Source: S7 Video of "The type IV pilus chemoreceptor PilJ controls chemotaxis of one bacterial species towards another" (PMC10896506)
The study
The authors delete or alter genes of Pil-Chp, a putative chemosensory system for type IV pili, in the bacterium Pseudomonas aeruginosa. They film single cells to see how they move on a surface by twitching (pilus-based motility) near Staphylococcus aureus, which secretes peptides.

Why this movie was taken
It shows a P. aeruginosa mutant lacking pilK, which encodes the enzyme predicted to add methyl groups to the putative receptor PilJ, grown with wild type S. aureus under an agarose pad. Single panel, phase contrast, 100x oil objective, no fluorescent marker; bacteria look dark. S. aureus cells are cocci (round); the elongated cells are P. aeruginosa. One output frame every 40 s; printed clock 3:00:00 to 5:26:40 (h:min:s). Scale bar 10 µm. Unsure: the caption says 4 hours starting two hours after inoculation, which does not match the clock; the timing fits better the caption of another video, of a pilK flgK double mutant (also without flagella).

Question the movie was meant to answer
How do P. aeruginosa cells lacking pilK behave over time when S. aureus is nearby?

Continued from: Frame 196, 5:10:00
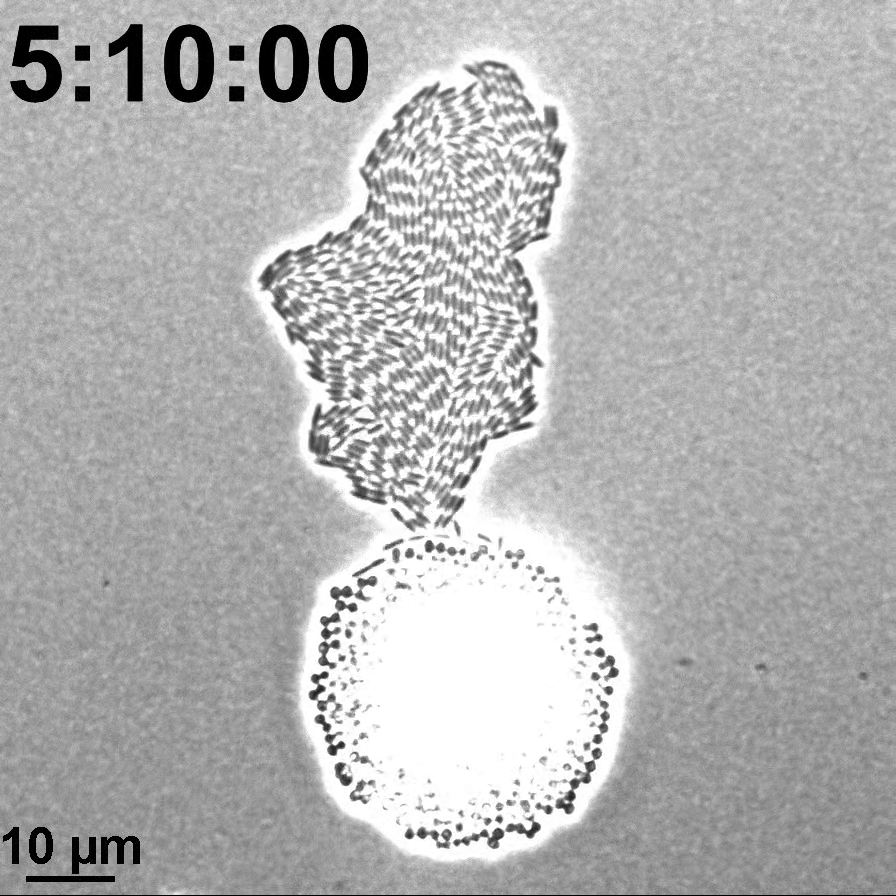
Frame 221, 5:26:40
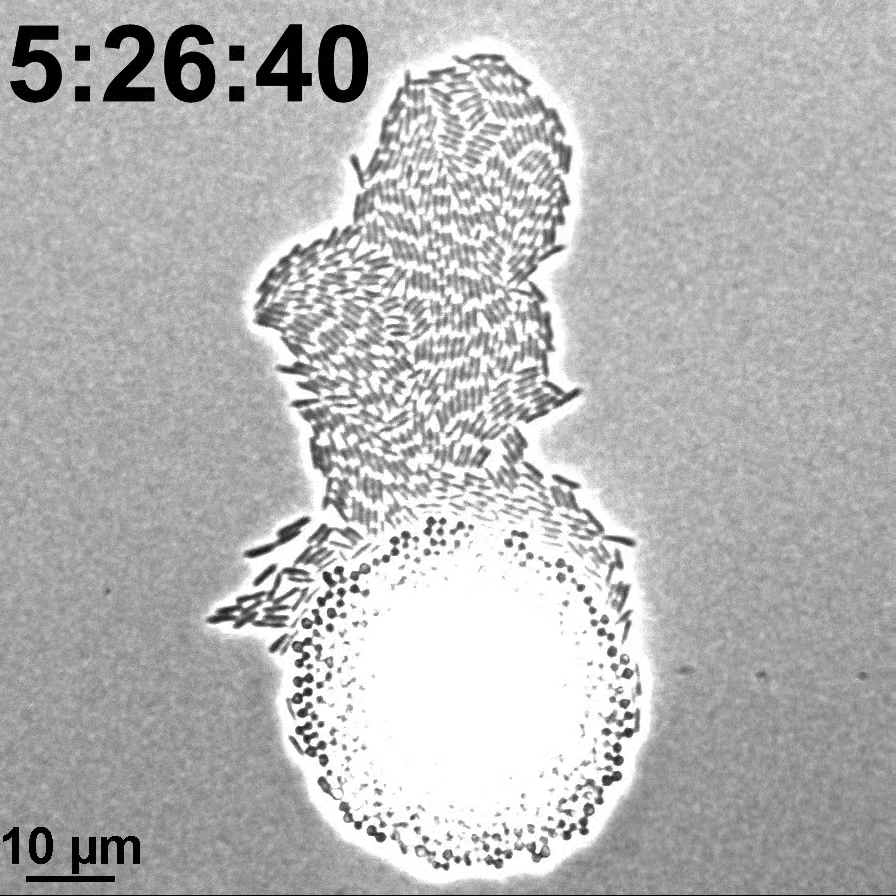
The *P. aeruginosa* cells now spread around the *S. aureus* cluster, and late in the interval some move in a way growth alone hardly explains. Until about 5:21 the contact broadens steadily from a narrow wedge to a front, as rods turn parallel to the cluster's edge and advance along both sides. This suits the proposed channel under lifted agarose, with raft pressure feeding it. The cocci still multiply, and rods collect mainly at their border, without clear penetration or widespread lysis.

From about 5:23, lone rods appear along both flanks well ahead of the front, up to about 10 µm from the nearest packed rods, within one or two 40 s steps. On one flank, rods also fan about 9 µm outward, mostly within the last 3 minutes. Gaps between these rods make simple pushing unlikely and favour pilus-driven twitching, although flagella, if present, could carry rods in the fluid along the border. Rods also splay from raft edges far from the cocci; the study's *pilK* raft grown without *S. aureus* frays too, so loosening needs no contact.

The mutant therefore probably retains motility, but the outward fan argues against steady attraction. Wild-type rods in the study's coculture movie also circle the cluster, so this border movement is not special to loss of PilK.

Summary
Two species multiply in confinement, and for two hours growth alone explains almost everything. The *P. aeruginosa* rods elongate and probably divide side by side; their raft doubles in area every 33 to 34 minutes with no burst, reaching about eleven times its starting area by 5:00:40. Growth pressure mainly stretches the raft until about 4:00, then widens it, turns blocks of rods, frays its edges and, around 4:35, closes a notch abruptly. The *S. aureus* cluster widens from about 12 to 35 µm over the same two hours and probably thickens.

Known signalling would have PilJ sense *S. aureus* peptides, PilK tune PilJ by methylation, and ChpA redirect the pilus motors (PMC12632253). None of these molecules is visible here. The gap of just over 30 µm shrinks through both colonies' growth, without departing rods, until about 5:08:40, when it is 3 µm. Within 40 s a lone rod lies at the cocci, and by 5:10:00 a wedge of rods touches them. The rods then spread around both flanks; from about 5:23 lone rods run ahead along the border and others fan outward.

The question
Partly. *P. aeruginosa* cells in this movie stay in their raft for more than two hours near growing *S. aureus*, reach it largely because both colonies expand, and separate as single rods only at contact. The late start alone is weak evidence of a defect: in the study's wild-type coculture movie the raft also holds until about 4:47. The clearer difference is distance. Those wild-type rods leave one by one across about 15 µm of open agarose and soon circle the cluster, whereas here the raft lies within 15 µm from 4:39 on and releases none until 3 µm. This growing-raft phase resembles pilus-less cells, which grow up against *S. aureus* (PMC11389416), but loose rods at the end suggest the mutant can still move. Other *pilK* cells certainly can: in the study's hypermotile *pilK* coculture, a raft breaks up and scatters in all directions, so loss of PilK appears to give two behaviours, neither steadily directed. One raft per condition, unmatched geometry and no peptide measurement limit this, and the strain here may also lack *flgK*.

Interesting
1. The *S. aureus* colony may open a path for its competitor. Rods entered its border within 40 to 80 s, perhaps through fluid under lifted agarose; wild-type rods circle the same border. Moderately plausible, although in other work invasion into the colony depends on pili (PMC11389416). Test: replace the cocci with inert beads of similar height, and use a pilus-less *pilA* mutant; border entry in both would favour mechanics over sensing.

2. Rods loosen late at raft edges far from the cocci as well as near them. The *pilK* raft filmed alone also frays and occasionally sheds a rod, so an *S. aureus* signal is not required; crowding, or nutrient or oxygen shortage, could be the cue. Low to moderate confidence, because pressure may contribute. Test: compare *pilK* rafts of matched size with and without cell-free *S. aureus* medium, and label pili to see whether separating rods extend and retract them.

3. Dark spots appeared inside the raft from about 4:37, multiplied until 5:09:20 and vanished by 5:10:00 as the wedge formed. Rods may tip upright under compression and settle when pressure falls. Moderate confidence; dying cells are less likely. Test: three-dimensional imaging of membrane-labelled cells with a death dye, varying agarose stiffness.

